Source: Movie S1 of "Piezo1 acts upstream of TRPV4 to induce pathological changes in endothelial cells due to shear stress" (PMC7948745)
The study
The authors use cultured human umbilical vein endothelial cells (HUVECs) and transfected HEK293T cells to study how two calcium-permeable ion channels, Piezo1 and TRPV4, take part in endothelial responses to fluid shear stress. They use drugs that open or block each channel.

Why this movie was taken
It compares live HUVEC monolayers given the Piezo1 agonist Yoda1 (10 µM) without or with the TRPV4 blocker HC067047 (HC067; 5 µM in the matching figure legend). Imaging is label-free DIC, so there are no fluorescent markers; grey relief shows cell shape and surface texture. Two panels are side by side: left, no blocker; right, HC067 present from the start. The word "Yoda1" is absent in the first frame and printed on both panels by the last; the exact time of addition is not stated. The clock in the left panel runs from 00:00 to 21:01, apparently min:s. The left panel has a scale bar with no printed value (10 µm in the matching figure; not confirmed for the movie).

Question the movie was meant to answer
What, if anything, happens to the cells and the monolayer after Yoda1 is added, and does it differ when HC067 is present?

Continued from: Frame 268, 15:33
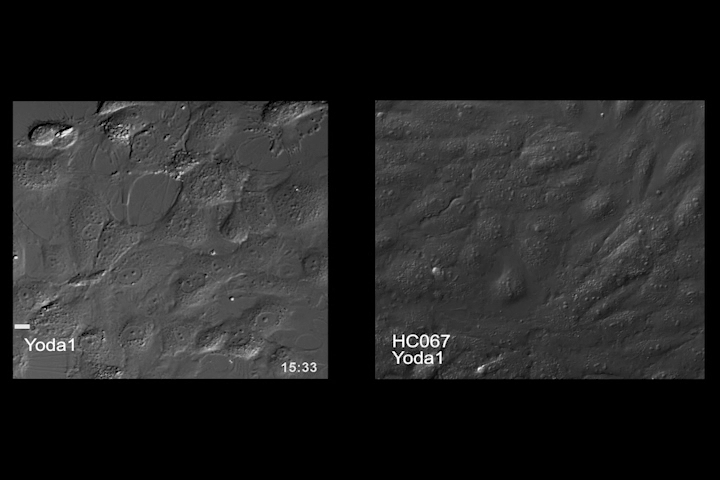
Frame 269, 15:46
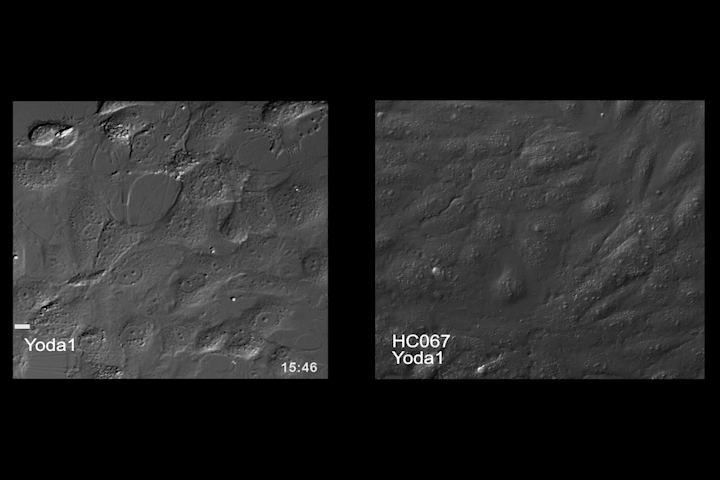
Neither endothelial sheet visibly changes shape over these 13 seconds. With TRPV4 blocked, the HC067 cells keep both the sinuous border and the straighter seam just below it closed, with the same course and end points. The strip of cell between these two lines neither narrows nor bunches up, so it is probably not being pulled strongly toward either neighbour. Granules in the domed cell and around it also stay in register.

Without blocker, the cells keep the first probable gap open, with its rim bowed and its floor lines in place, and the spiky margin near the top of the sheet does not advance or retreat.

The contrast therefore stands, but its cause remains open: HC067 may block a TRPV4 signal triggered by Yoda1, or may have lowered resting calcium and tension before the drug arrived. The brief baseline here cannot separate these.

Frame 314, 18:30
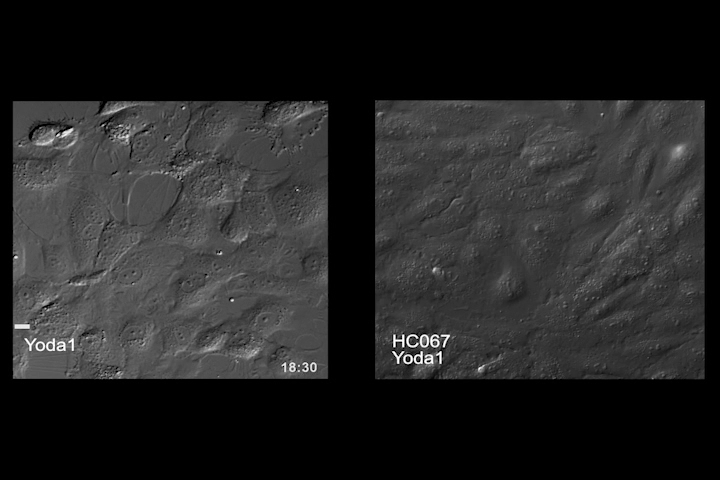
Neither endothelial sheet clearly changes state over these nearly three minutes. With TRPV4 blocked, the HC067 cells stay joined: the sinuous border remains closed, and the two elongated cells keep their length and spacing. A blurred bright body appears over one of them late on, but it comes in from beyond the field after 17:02 and moves across while the cell's outline and granules stay put. It is probably a detached cell or debris floating above the sheet, not a bleb or a rounding cell.

Without blocker, the cells keep the first probable gap open, with no edge spreading back. At its upper corner the bright granular cluster looks less compact, and near the top of the sheet the scalloped, spiky margin stands out slightly more. Both fit slow local remodelling of retracted edges, although focus may contribute. Eighteen minutes in, repair is still not visible, so either pull persists or junctions have not reassembled.

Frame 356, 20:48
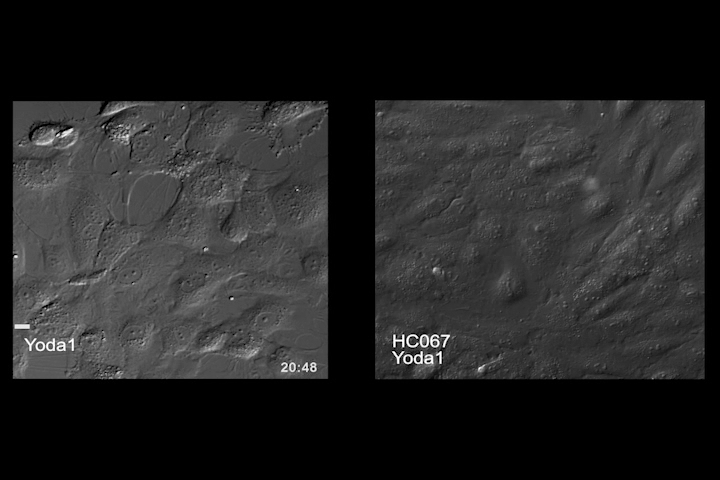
Neither endothelial sheet clearly changes state over these two and a quarter minutes, so the contrast lasts past twenty minutes. With TRPV4 blocked, the HC067 cells stay joined: the sinuous border is closed, and the two elongated cells and the nearby domed cell keep their outlines and granules. The blurred body drifts steadily from above one elongated cell to beside the domed one without moving anything beneath it, which strengthens the reading of material floating above the sheet. If the scale bar is 10 µm, it travels well under a micrometre per second, so bath movement probably adds too little shear here to be a meaningful Piezo1 stimulus.

Without blocker, the cells keep the first probable gap open with its rim bowed, and the scalloped margin near the top of the sheet stays retracted. The granular cluster at the gap's corner remains loose, probably from slow edge remodelling, but no protrusion enters to reseal. This fits persistent tension or stalled junction repair; DIC cannot choose between them, and one field per condition limits the comparison.

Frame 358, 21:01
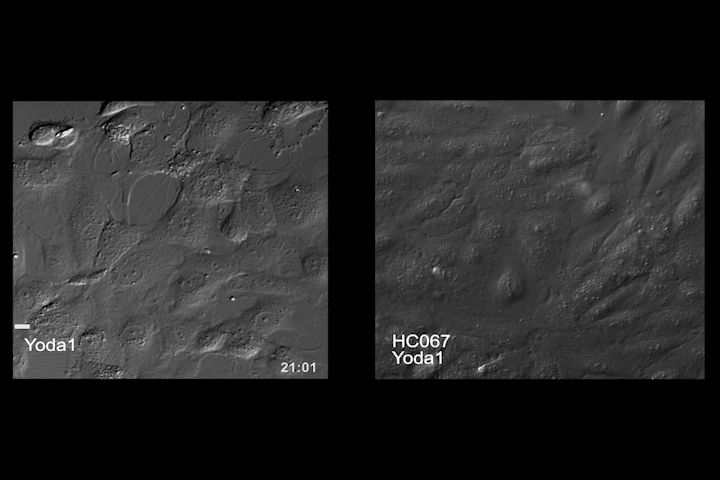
Neither endothelial sheet visibly changes over these last 13 seconds, so each ends the movie in the state it has held for many minutes. Without blocker, the cells leave the first probable gap open, with its rim bowed and no protrusion crossing its floor; the other smooth spaces and the compact domed cell also persist. With TRPV4 blocked, the HC067 cells keep the sinuous border closed and their granules in place, while only the floating body drifts a little further.

Over the whole movie, the cells without blocker retract at several margins within about five minutes of the Yoda1 label, then slow; the first gap stops growing at about 07:20 and one cell draws in until about 12 minutes. The HC067 cells never visibly part. This fits Piezo1 starting a calcium signal that TRPV4 must prolong before contraction or junction loosening can open the barrier. That chain is inferred, since neither calcium nor junction proteins are seen. With no Yoda1-free control shown, and with the first site shifting slightly before the label, timing alone links the openings to the drug.

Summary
In a resting endothelial monolayer, junctions and substrate adhesions balance actomyosin pull. Yoda1 favours Piezo1 opening and calcium entry. In pancreatic stellate cells this activates TRPV4 and prolongs the calcium rise, a step tested with phospholipase A2 blockers (PMC9089793). In HUVECs, a direct TRPV4 agonist quickly lowers barrier resistance (PMC7845413).

At 00:00 both sheets look continuous. The Yoda1 label appears between 00:12 and 00:25. Without blocker, a contact that was already shifting slightly before the label parts at 00:25 and is an obvious smooth, bow-rimmed probable gap by 00:37. It reaches about three quarters of its final area by 02:06, stops growing at about 07:20 at roughly 30 µm across (if the scale bar is 10 µm), and stays open at 21:01. Other margins yield almost as early: a second smooth space from about 01:16, a broken long ridge from 02:19, and a further space across that ridge by 04:37. One domed cell draws its edge in by about 9 µm between roughly 4 and 12 minutes. With HC067, cells stay joined throughout, apart from one dome becoming slightly pointed and softening that may be focus. Calcium, tension and junction proteins remain unseen.

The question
After Yoda1, the cells without blocker retract and their monolayer probably opens at several sites; with HC067, no comparable opening appears through 21:01. Up to 02:56 the cells without blocker move about three times as far as those with HC067; by about ten minutes the two fields are equally still. The movie answers the question partly, showing the difference clearly for these two fields: compare 00:12 with 02:56 for the first openings, 06:06 for retraction elsewhere, 11:59 for the contracted cell, and 21:01 for persistence. This supports a need for TRPV4 activity downstream of Piezo1, but does not prove that sequence. There is one field per condition, no Yoda1-free control and a baseline too short to rule out prior weakness at the first site. The HC067 cells looked more domed initially, and DIC cannot exclude thin cytoplasm across the openings.

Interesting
First, the main opening grows quickly, slows over several minutes, then holds its size for nearly fourteen without resealing. Pull and adhesion may reach a new balance, or junction repair may stall. I am confident of this time course, not its cause. Washing out Yoda1, adding HC067 late or inhibiting myosin, with traction-force imaging, could separate these.

Second, retraction is widespread but not synchronous: margins part within the first minutes, while one cell contracts for about eight minutes more slowly. Weak junctions or variable channel activity could set the order. I am confident of the timing, and that the first site was moving before the label; whether drug had already arrived is unknown. Imaging calcium and VE-cadherin together, with a longer baseline, would test this.

Third, fine lines cross the floors of the openings, and spikes line one retracted margin. They may be retraction fibres anchored at surviving adhesions, guiding later repair. My confidence is moderate; folds in thin cytoplasm could look similar. Membrane and paxillin labels, followed through washout, could distinguish them.

